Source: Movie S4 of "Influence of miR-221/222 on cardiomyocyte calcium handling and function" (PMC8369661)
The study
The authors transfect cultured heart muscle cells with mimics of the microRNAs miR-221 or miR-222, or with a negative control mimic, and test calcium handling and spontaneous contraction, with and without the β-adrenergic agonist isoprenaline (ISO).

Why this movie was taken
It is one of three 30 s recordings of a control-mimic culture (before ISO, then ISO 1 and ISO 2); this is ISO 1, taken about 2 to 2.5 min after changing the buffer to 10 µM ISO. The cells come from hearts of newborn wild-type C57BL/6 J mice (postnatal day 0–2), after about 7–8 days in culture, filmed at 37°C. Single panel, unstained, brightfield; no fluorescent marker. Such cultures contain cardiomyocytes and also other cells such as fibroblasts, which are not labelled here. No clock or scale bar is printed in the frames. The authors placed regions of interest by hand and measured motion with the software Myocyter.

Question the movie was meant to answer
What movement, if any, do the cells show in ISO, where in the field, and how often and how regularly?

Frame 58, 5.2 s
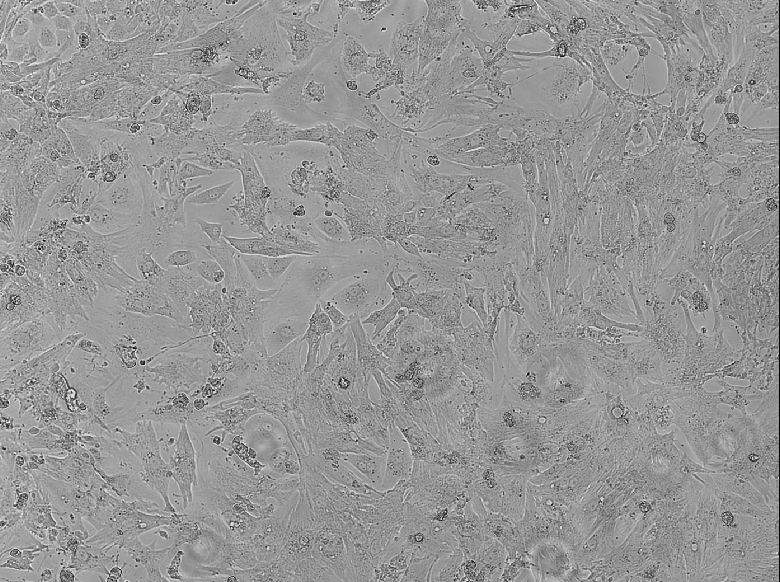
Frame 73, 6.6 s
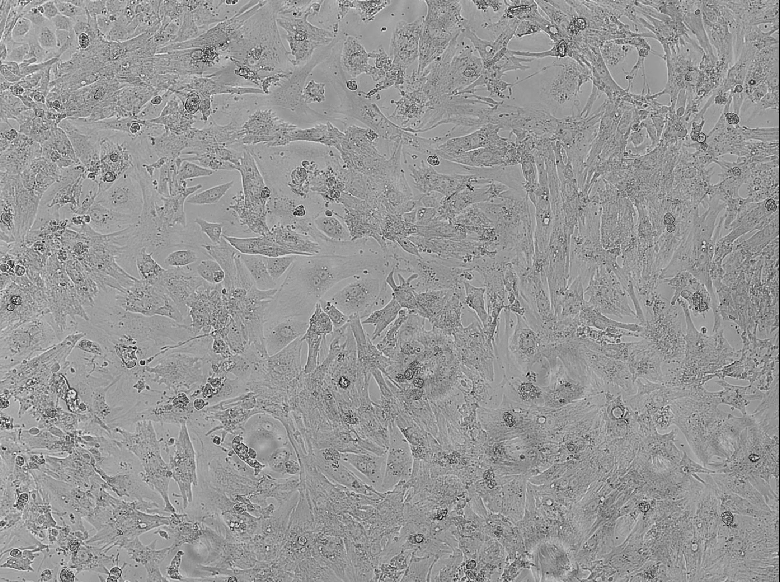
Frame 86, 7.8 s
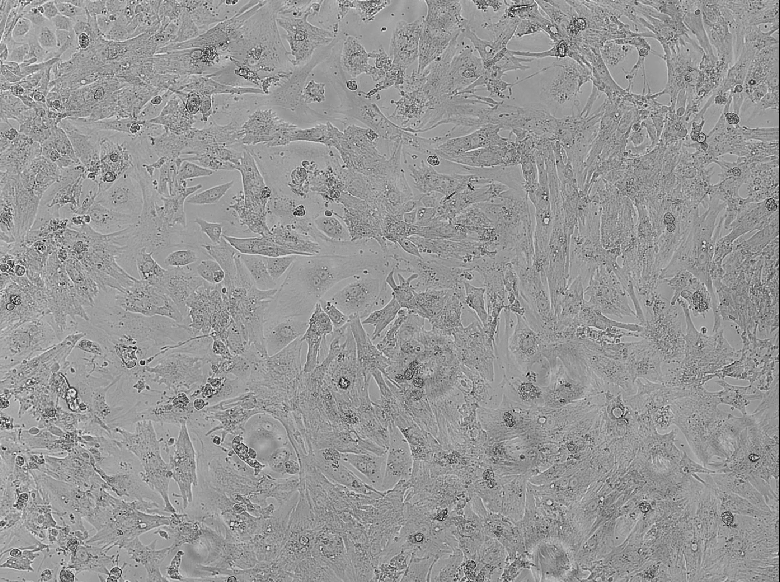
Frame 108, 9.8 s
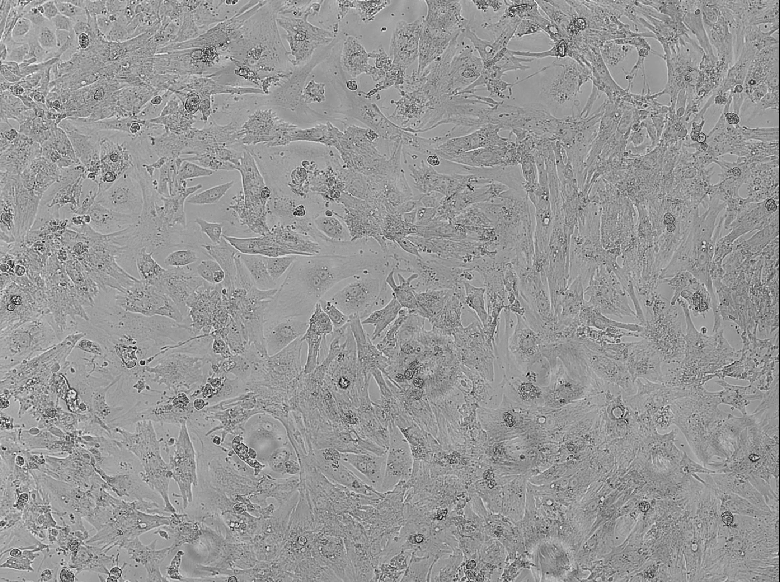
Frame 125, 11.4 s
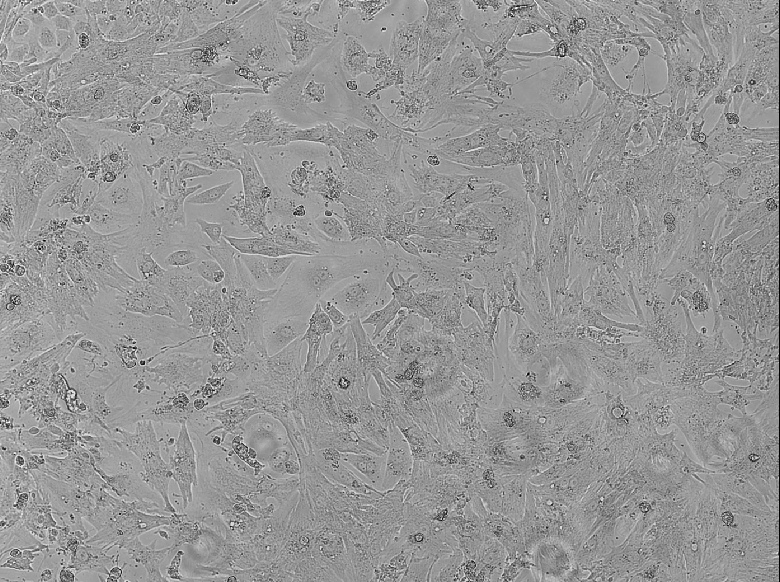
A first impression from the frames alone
The same 0.28 s interval is missed early, missed when it arrives suddenly, but followed after a gradual speed-up. By the timing in my notes, the patch skips beats while the layer runs at about 0.28 s near the start. It also misses the single early beat at 13.3 s, which comes 0.28 s after the previous one. Yet it follows one-to-one at 0.28 s from about 23 s to the end. The late fast run was reached through a ramp from about 0.46 to 0.37 to 0.28 s. In heart muscle generally, action potential duration and refractoriness adapt over several beats, so a ramp can be followed where an abrupt step fails, and 1:1 and 2:1 responses can both exist at one rate. This history dependence is an alternative to my earlier suggestion that the junction or excitability improved as ISO signalling built up. The two predict different things: a steady ISO effect lasts, whereas hysteresis depends on how the rate was reached. What came before frame 1 is unknown, so the early skipping cannot be assigned to either.

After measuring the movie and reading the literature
Loosely linked heart-cell patch becomes locked under isoprenaline
In one dish, one patch of heart cells that did not visibly beat before the drug first beat out of step with the surrounding sheet in isoprenaline, then locked to it and was still locked in the next recording, which points to a weak link that improved and not to a memory of how the fast rate was reached.

Seen in one patch of one dish; pacing, voltage and a time-matched dish without ISO are missing, so cause and mechanism are untested.

The first reader saw a far-left patch skip beats early, miss one sudden early beat, and follow the same 0.28 s interval late, and proposed that the route to the fast rate mattered. The beats are real. The patch is sharply bounded and early on matches nothing else in the field, moving about 0.5 px per beat on a nearly still background. It gives 11 beats to the layer's 16 in frames 1-52, misses 145, and follows 28 of 28 late.

The comparison fails from the patch's side. It usually fires late, so the seven listed misses reach it 0.14-0.21 s after its own contraction; 145 arrives after 0.19 s, not 0.28 s. Fast rate is also not the whole problem: with the layer at about 0.5 s, delays still spread up to 0.23 s and phase is no better than chance. Locking is tight by frames 180-244, before the fast run.

The sister recordings favour a lasting change. Before ISO the patch shows no beat-sized motion over 48 slow layer beats. A refractoriness memory would not stop it following those. In ISO 2 it is locked from the start (84 of 87 beats of its neighbour) and follows the one clean abrupt 0.28 s beat, 135, at full amplitude. The reader named such a response as refuting, but ISO 2 comes about 90 s later, so exposure is not strictly equal and history could still contribute inside ISO 1.

The best account is a loosely linked patch whose link or excitability improved. Whether it had its own pacemaker is open. For: slower beating and one beat ahead of the layer (107). Against: some early locking (p about 0.04 at two of three thresholds), only that one lead, and delays that lengthen with short recovery, as decremental conduction also predicts. Chance loss and recovery of synchrony, without any ISO build-up, also remains possible.

The paper reports beat counts and one ROI trace; no ROI lies on this patch, and I found no passage on local synchrony. Fig. 3A shows clusters among fibroblasts, where loose links are expected. Loss and recovery of synchrony through fibroblasts, and fewer activation sites after ISO, are published. In the miR-222 dish separate patches stay separate in ISO 1 and ISO 2, so locking is not general. What is new is only this one sequence: still, loose, locked.

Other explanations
1. History-dependent refractoriness (first reader), about 8% as main cause. For: 145 missed, late 0.28 s run followed. Against: no following in control at slow rate; loose timing at about 0.5 s; locking before the fast run; abrupt 0.28 s followed in ISO 2. Not excluded within ISO 1: ISO 2 is a later exposure, and there is one failed step (145) and one clean followed step.
2. Early decremental (3:2, Wenckebach-like) conduction with no pacemaker in the patch; this is a form of the weak-link account and about as likely as the own-rhythm form. For: lags of about 0, +1, skip in frames 19-50; longer delay with shorter recovery (rho=-0.52). Against: one patch lead at 107, and delays of 0.21-0.23 s after 0.4-0.5 s recovery. The two forms cannot be separated here.
3. Loss and recovery of synchrony by chance through fibroblasts, unrelated to ISO build-up, about 12%. Published (PMC3123623). For: a single episode and no time-matched control. Against: still without ISO, and locked through all of ISO 2.
4. Local coupling interval alone with nothing changing, about 5%. For: the seven early misses listed fall at 0.14-0.21 s. Against: 0.19-0.21 s followed 6 of 6 late.
5. Sampling, drift or passive-pull artefact: rejected. The same detector has ROI11 follow ROI1 83 of 83 in ISO 1, including 145; patch background is 0.02-0.06 px.

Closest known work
Nearest, PMC3123623 (opened, passages): cardiomyocytes joined through a fibroblast synchronise, become asynchronous again and recover, with asynchronous periods under 30 beats. Same: loosely joined groups slipping and relocking. Differs: engineered chip, spontaneous, no passage on isoprenaline found.
PMC4452796 (opened, passages): 100 nM ISO tends within 1 min to reduce activation sites in neonatal rat monolayers (2 to 1 on glass, 4 to 2 on PDMS). Same: ISO unifies activity. Differs: no single patch followed from still to locked.
PMC9541716 (opened, passages): background on mutual entrainment and firing/non-firing pacemaker pools. PMC8178324 (opened, passages): joined clusters synchronise to a slower rhythm, no drug.
Abstracts only: PMC11666346 (ISO-induced alternans), PMC12900431 (phase resetting). One search on rate hysteresis (a check or 24 by topic) gave no matching paper; hysteresis of 1:1 and 2:1 responses is established knowledge.
LEFT AS NEW: only the sequence still, loose, locked in one patch over three recordings around ISO.

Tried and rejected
Difference from a fixed rest frame gave a drifting baseline; replaced by a moving rest template and sub-pixel displacement. A wide response window overstated early following (9/12 at 0.24-0.30 s and 4/8 at 0.30-0.40 s, 3/6 at longer intervals); replaced by phase statistics and time since the patch's own beat. Nearest-beat lags produced false leads of 0.14-0.17 s at 13.8 and 100.2; a strict search leaves one lead, 107. At frame 107 only 7 of 1706 layer blocks active at 108 had already begun to move, none beside the patch, so that lead is local. Threshold 0.5 drops the weak patch beat near 23 and raises the early-locking p from 0.04 to 0.21. The recovery curve was meant to separate own rhythm from decremental conduction and does not. In ISO 2, abrupt intervals that follow a locally dropped beat were not counted as clean.

